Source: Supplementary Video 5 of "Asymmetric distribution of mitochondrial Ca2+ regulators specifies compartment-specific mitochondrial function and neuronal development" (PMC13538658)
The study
The authors culture mouse cortical pyramidal neurons, electroporated with plasmids at embryonic day 15.5, and compare how mitochondria in axons and dendrites handle calcium, and which proteins are involved.

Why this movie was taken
It tests overexpression (OE) of MICU1 or MICU2, proteins that regulate the mitochondrial calcium uniporter. Three stacked panels show dendritic mitochondria: control (top), MICU1 OE (middle), MICU2 OE (bottom). All are in CPA (30 µM), which blocks the pump that refills the ER with calcium. The sensor is mito-jGCaMP8m, in the mitochondrial matrix, brighter when calcium rises; it is shown in pseudocolour (no colour key). Plots on the right trace intensity against time in seconds, with a different intensity scale for each panel. Neurons were 15-21 days in culture. Labels mark two recordings, '1st Stim.' then '2nd Stim.', each about 30 s at 2 images per second; each stimulus is 10 pulses at 10 Hz, with about 7 min between the two. Low TTX suppresses spontaneous activity. The scale bar length is not stated for the movie (5 µm in the matching figure).

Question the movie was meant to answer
How does matrix calcium in dendritic mitochondria respond to each of the two stimulations, and does this differ between control, MICU1 OE and MICU2 OE?

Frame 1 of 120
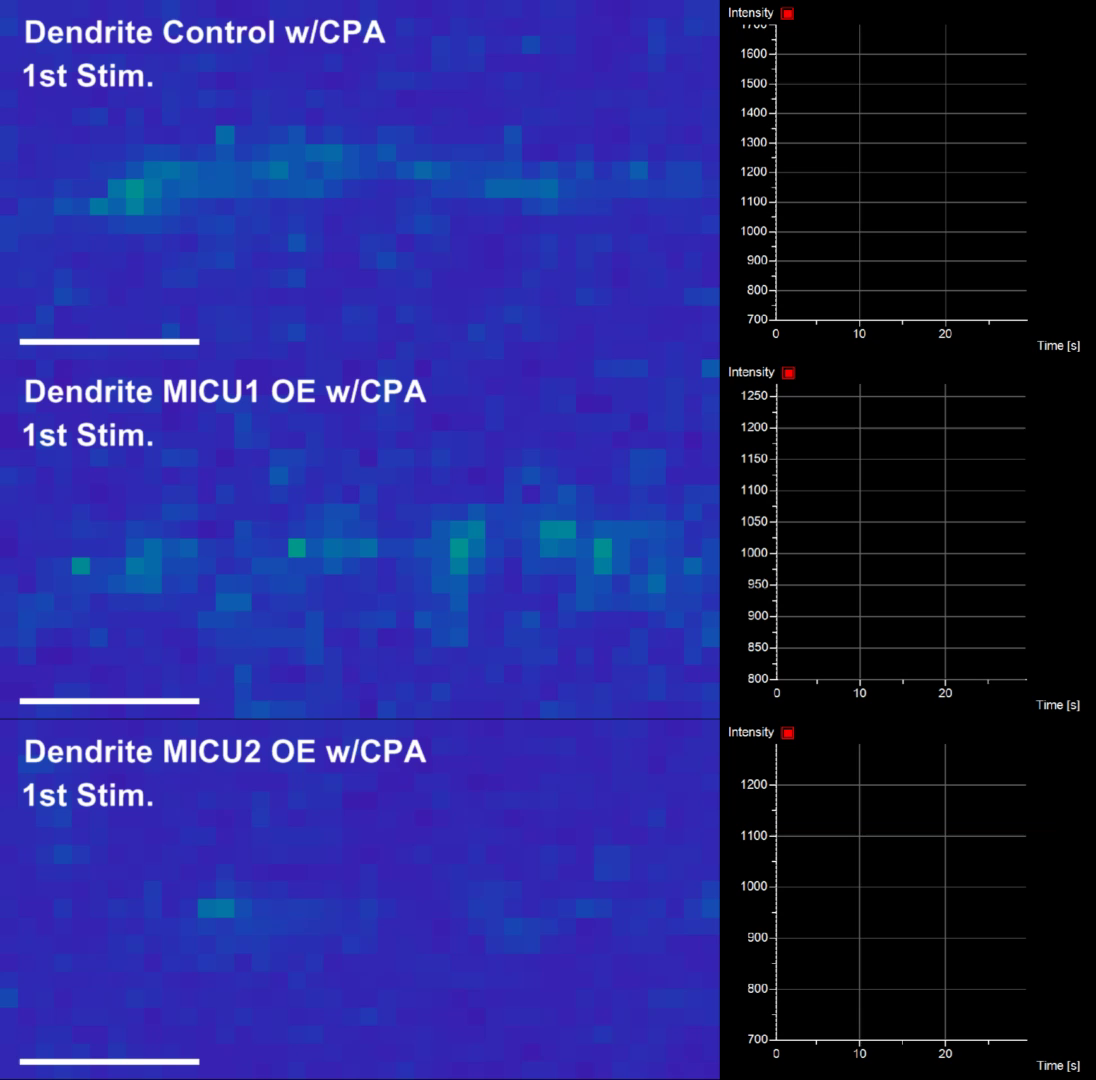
These are dendritic mitochondria of cultured cortical pyramidal neurons, at rest before any visible response. When a neuron fires, action potentials spreading into the dendrite open voltage-gated calcium channels. The negative matrix potential then pulls calcium in through the uniporter, and exchangers slowly export it. In other cells, MICU1 and MICU2 sense calcium on the intermembrane-space side: they keep the pore shut at resting calcium, and MICU1 also helps it open when calcium rises. The ER can add calcium at close contacts, but CPA stops SERCA refilling it, so its stores probably leak down. The experiment asks how much calcium a ten-pulse train still delivers to the matrix, whether a second train about 7 min later does the same, and whether extra MICU1 or MICU2 changes either response.

Matrix calcium now looks low: mito-jGCaMP8m barely outlines a nearly continuous line of mitochondria along the control dendrite, scattered patches in the MICU1 OE dendrite, and little beyond one small spot in the MICU2 OE dendrite. The traces are still empty. These differences need not mean different resting calcium, because sensor expression, mitochondrial content and focus also set the dim signal, so each dendrite is best judged against its own baseline.

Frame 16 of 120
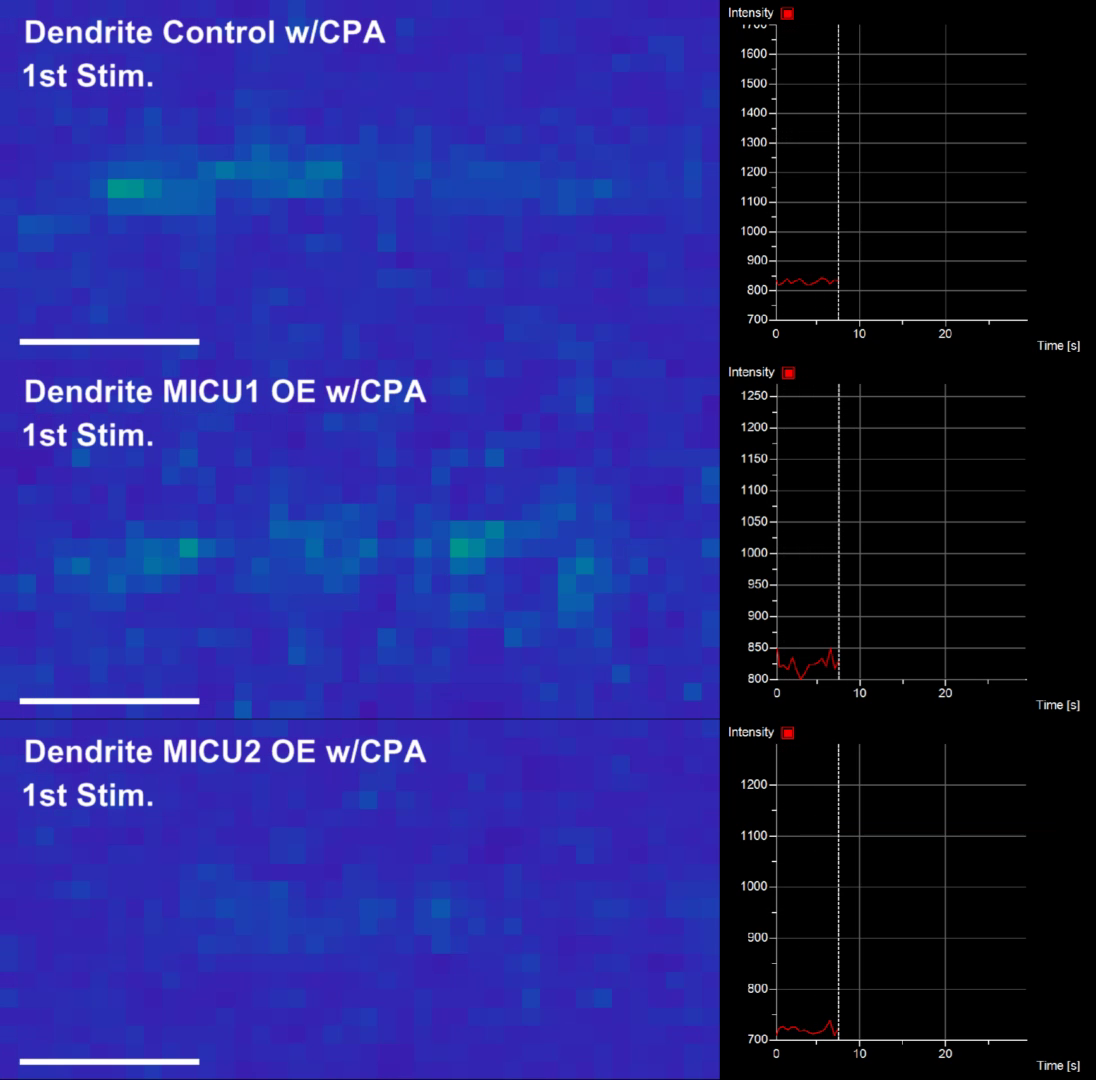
Matrix calcium stays at rest in all three dendrites for the first 7.5 s, so whatever small calcium entry occurs is probably matched by export. The mito-jGCaMP8m traces hover near 830 in control, between about 800 and 850 with MICU1 OE, and near 720 with MICU2 OE, with no sustained rise. No spontaneous calcium transient appears, as expected with low TTX, and any ER leak unmasked by CPA is not visibly loading the matrix on this timescale. This does not show that extra MICU1 or MICU2 closes the uniporter more tightly, because control mitochondria are equally quiet and the sensor may miss small fluxes.

The patches in the MICU1 OE dendrite keep returning to the same places, so they are probably stationary mitochondria whose dim signal flickers with noise, not local uptake or moving organelles. Its trace looks more jagged partly because its scale is narrower. The small MICU2 OE spot noted earlier is less bright but stays above background throughout, so it too is probably a resting mitochondrion.

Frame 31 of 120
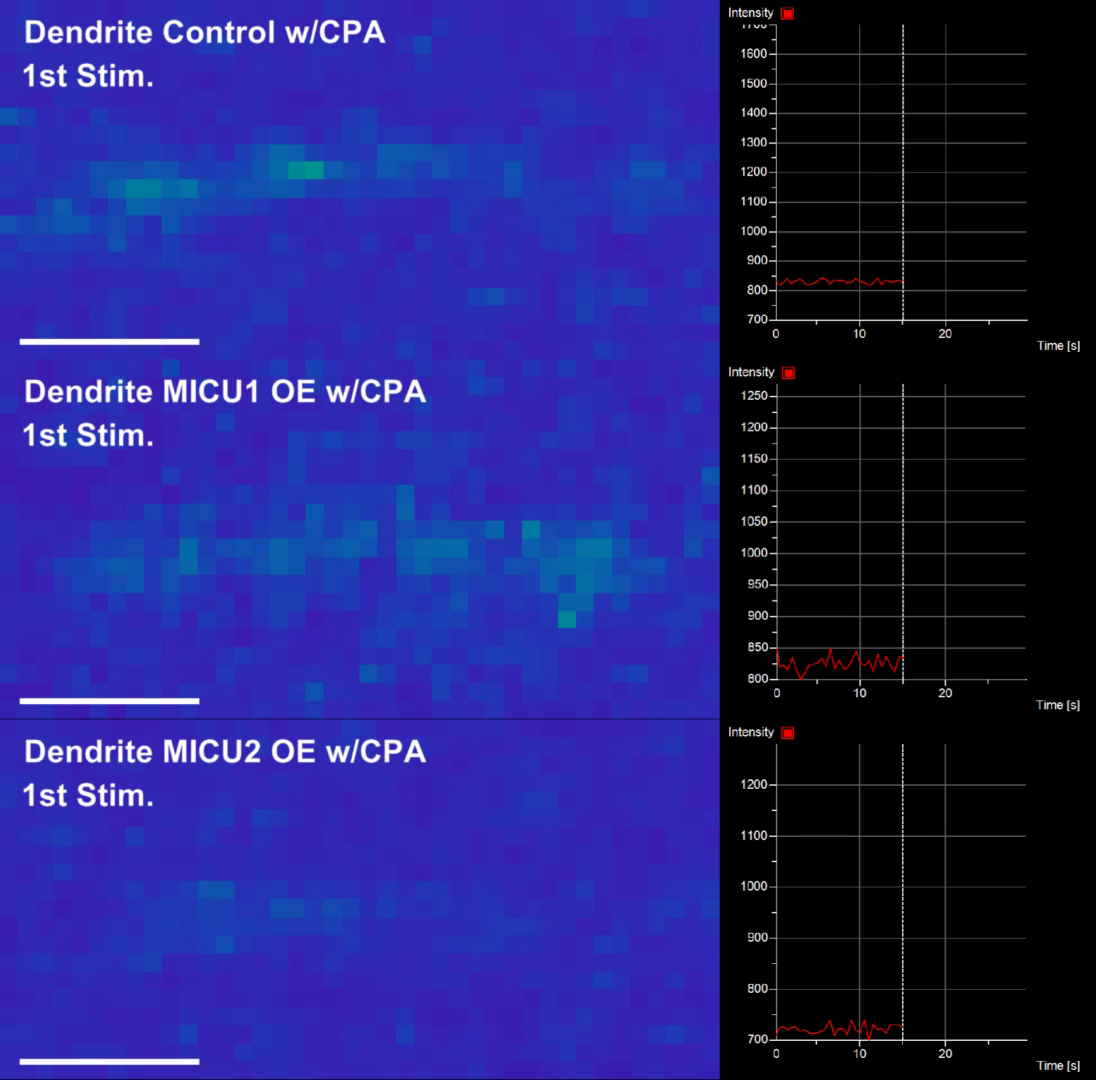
Matrix calcium is still at rest in all three dendrites at 15 s. The mito-jGCaMP8m traces stay near 830 in control, about 810 to 850 with MICU1 OE, and about 700 to 740 with MICU2 OE, with fluctuations that return to baseline within a sample or two. The stimulus is not marked, so the pulses have probably not been delivered yet, although a train that failed to raise matrix calcium would look the same so far.

The flat baselines show no progressive matrix loading in CPA over 15 s, nor obvious sensor bleaching, so each dendrite has a stable reference for a later response. The MICU2 OE dendrite, which looked nearly blank at first, shows a faint band recurring around the small spot, which probably marks mitochondria with dim resting sensor signal. The bright patches in the MICU1 OE dendrite flicker in place with no matching sustained rise in its trace, so they still give no evidence of local calcium uptake.

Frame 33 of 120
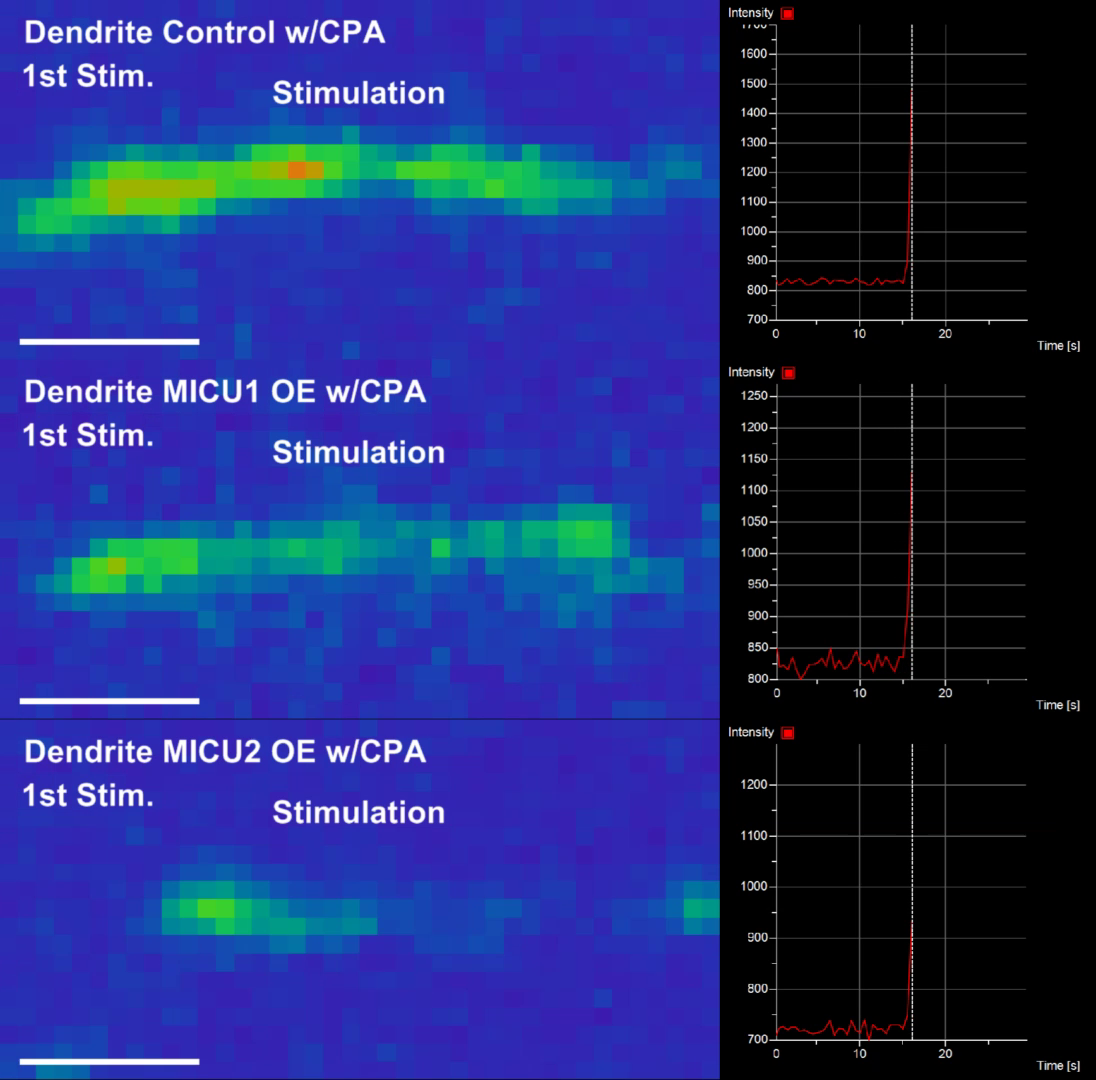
The dendritic mitochondria are now taking up calcium in all three conditions. The pulse train has begun, and the calcium it brings into the dendrite has probably risen enough to open the uniporter. The mito-jGCaMP8m rise starts small at 15.5 s, by about 60 to 70 units in control and MICU1 OE and about 25, just above its noise, in MICU2 OE. It then steepens by 16 s to about 1480, 1130 and 930. That acceleration could reflect pulses summing, cooperative MICU gating or the sensor's own cooperativity.

So extra MICU1 or MICU2 does not block uptake, and the response does not need ongoing SERCA refilling, though remaining ER calcium could contribute. The control rise is largest so far, but sensor level and mitochondrial content may differ, and the peak may not have been reached.

Signal rises along most of the control and MICU1 OE dendrites. In MICU2 OE it rises in the stretch where the faint band was brightest and in a separate segment beyond a dark gap, while a dim extension of the main stretch lags behind. This supports reading the band as mitochondria.

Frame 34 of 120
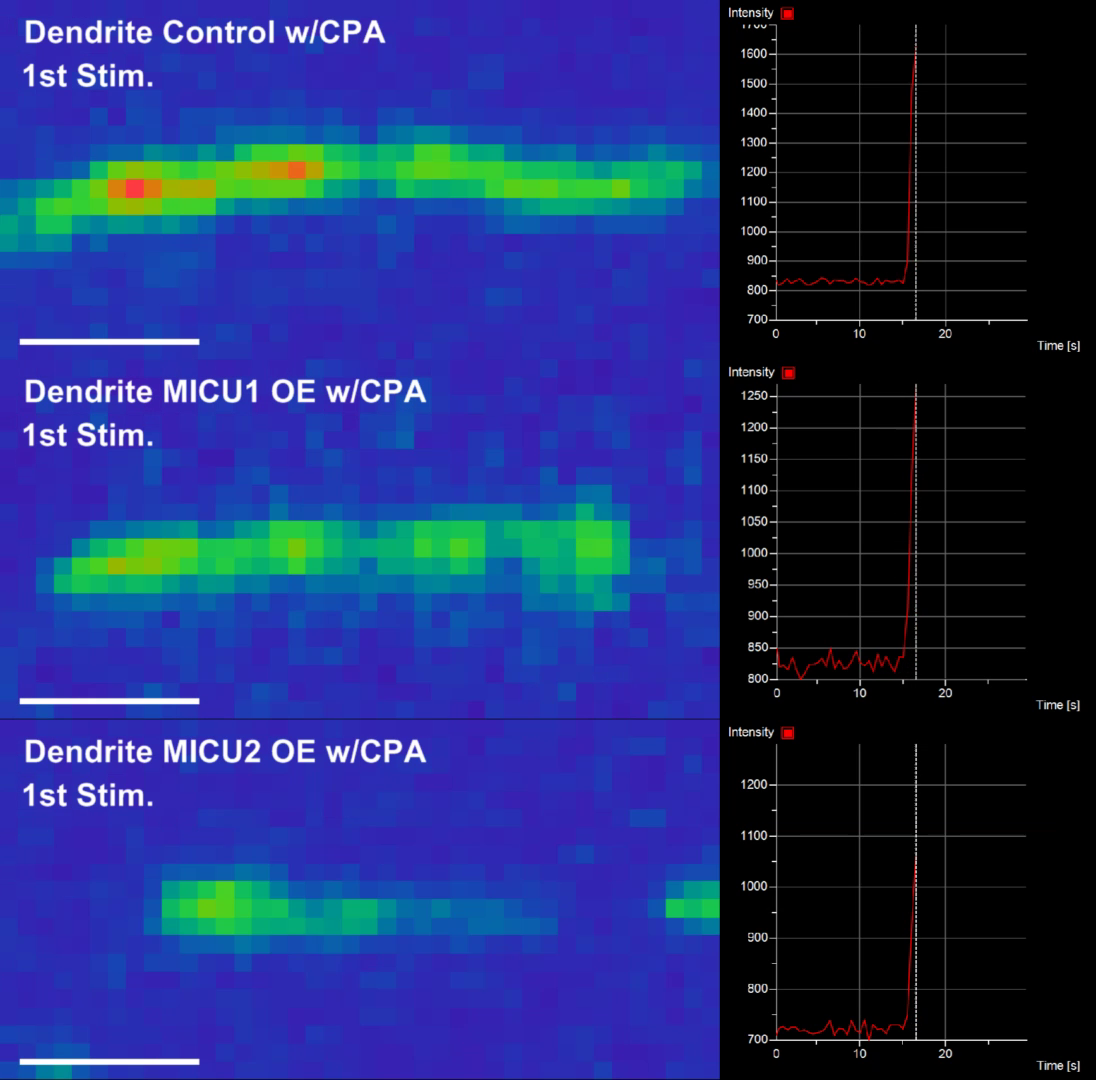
Matrix calcium is still climbing in all three dendrites at 16.5 s, although the stimulation label has gone and the train is probably just ending. Uptake can outlast the last pulse, because the uniporter keeps carrying calcium until the dendritic cytosol clears, and CPA may slow that clearance.

The control rise is slowing: mito-jGCaMP8m reaches about 1630, gaining some 150 units after nearly 600 in the previous half second. MICU1 OE (about 1265) and MICU2 OE (about 1060) gain similar amounts, but slow less from their smaller earlier steps. Control mitochondria may therefore have loaded faster and be nearing a balance of influx, buffering and export, though sensor saturation could also flatten the curve. Slower loading with extra MICU1 or MICU2 is possible, but one dendrite each cannot establish it.

In MICU2 OE, the dim extension is catching up with the main and separate segments, so all the visible mitochondria of this dendrite respond.

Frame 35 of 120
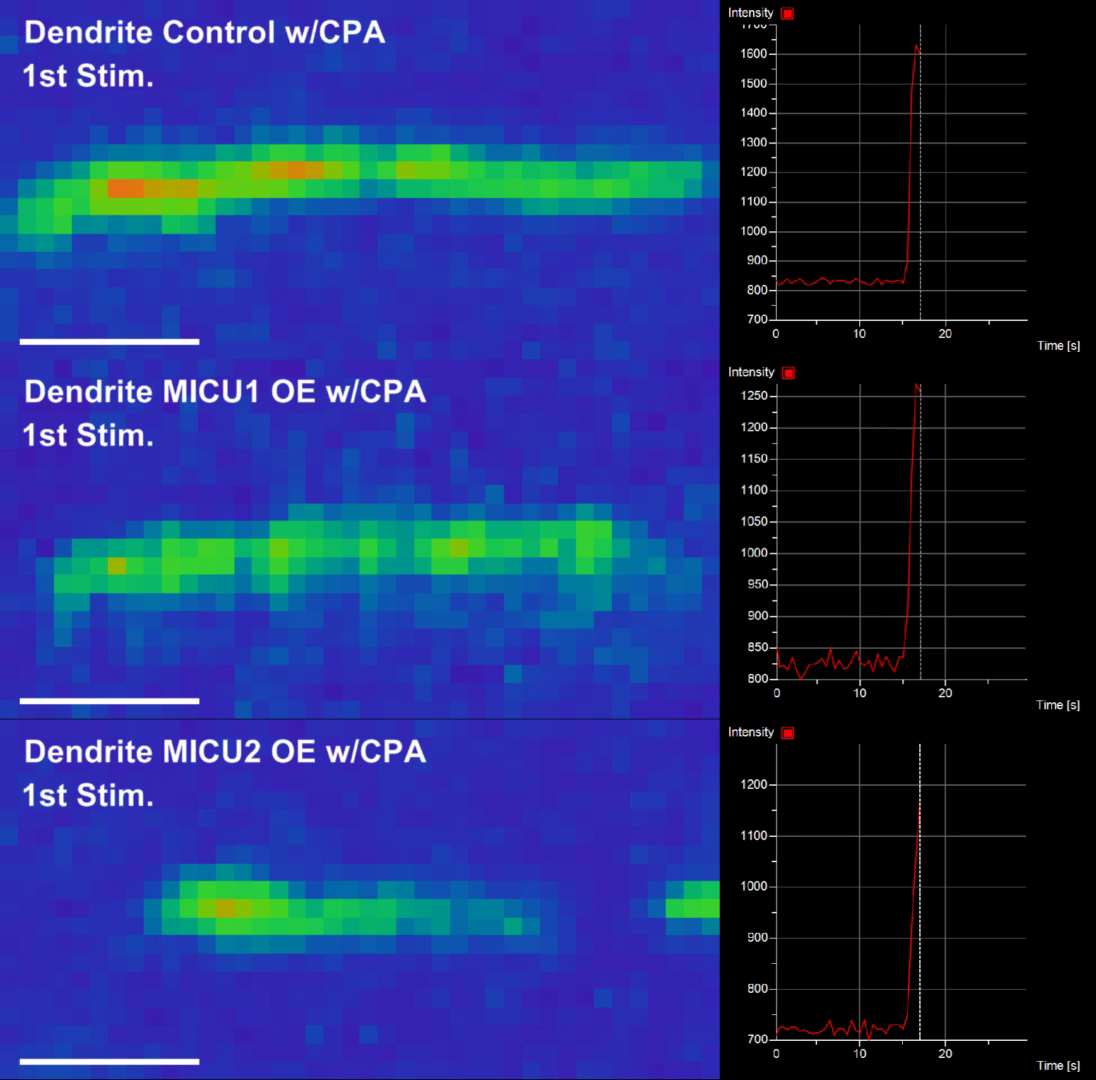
Net calcium uptake has stopped in the control and MICU1 OE dendrites by 17 s but continues with MICU2 OE. Mito-jGCaMP8m levels off near 1600 in control, after a peak of about 1630, and near 1260 with MICU1 OE. Both dips are too small to count as clearance yet, so entry through the uniporter is probably now matched by export and buffering as the cytosol clears. MICU1 OE levels off at the same sample as control, which weakens the idea that extra MICU1 slows loading.

MICU2 OE mitochondria gain roughly another 100 units, to about 1155, brightening in the main segment and along its dim extension. In other cells, MICU2 raises the calcium needed to open the uniporter, which by itself should end uptake sooner. Longer-lasting cytosolic calcium or slower export in this dendrite could explain the continued rise, so it cannot yet be attributed to MICU2.

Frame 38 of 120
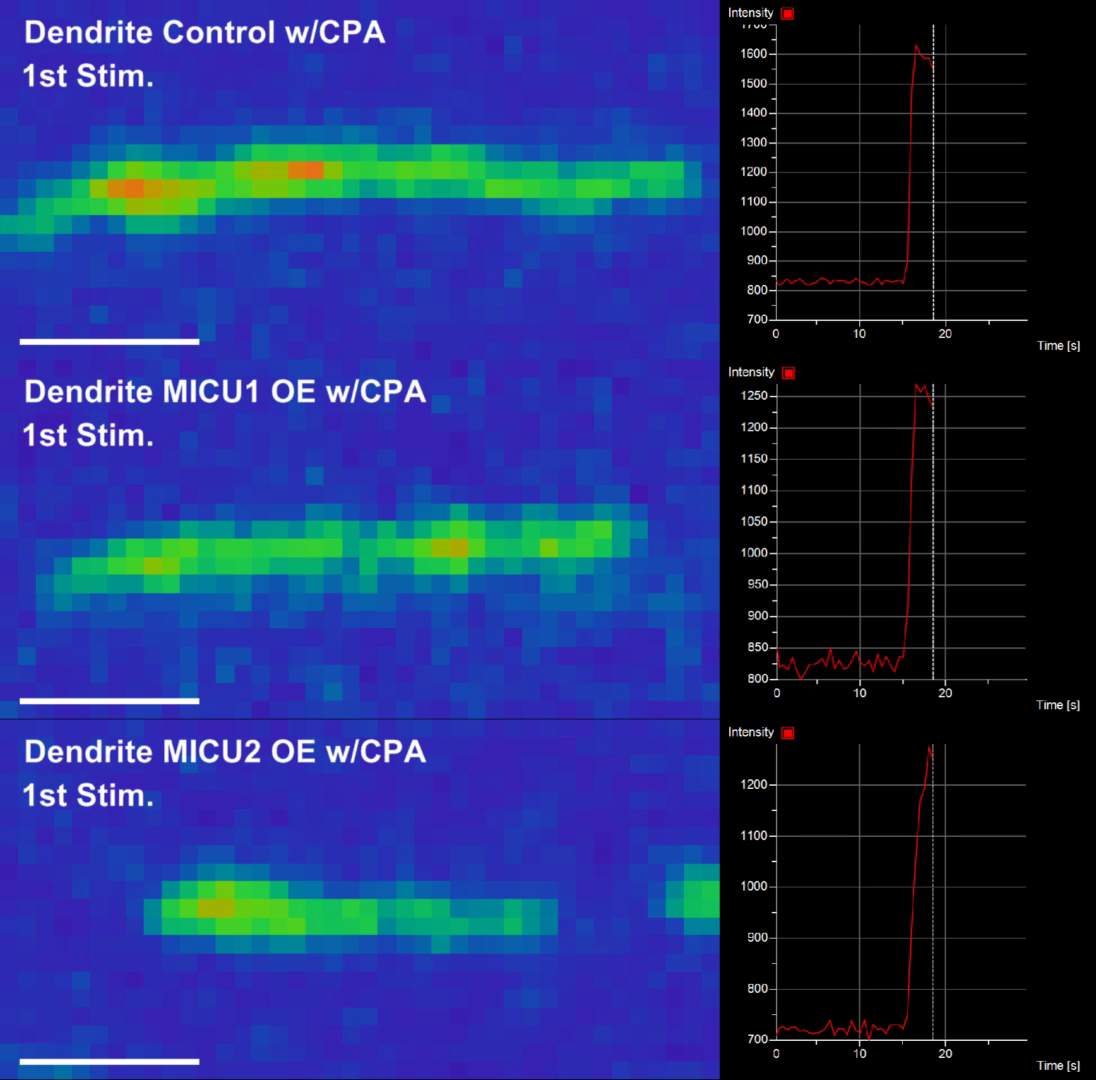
The control and MICU1 OE mitochondria are probably beginning to clear calcium, slowly, while the MICU2 OE mitochondria have only just reached their highest level so far. By 18.5 s, control mito-jGCaMP8m has drifted from about 1630 to 1550, and MICU1 OE from about 1270 to 1230. Each has lost only about a tenth of its rise in 2 s, and the MICU1 OE drop is still close to its noise. Loading took about 1 s, so export is much slower than uniporter entry. The sodium-calcium exchanger NCLX is the usual candidate, but a companion recording from this study shows dendritic mitochondria still clearing over a few minutes after NCLX knockdown, so another exporter may do much of the work here. Some continuing influx or calcium-phosphate buffering could also hold the signal up; slow sensor unbinding is unlikely over 2 s, because jGCaMP8m decays within a fraction of a second (PMC10060165).

MICU2 OE climbs to about 1275 at 18 s, some 1.5 s after the other peaks, and its dim extension becomes more evenly bright. That suggests prolonged entry or weaker export, but one dendrite cannot separate these from local differences. Its rise of about 550 now exceeds the roughly 440 with MICU1 OE; control, near 800, remains largest in raw units.

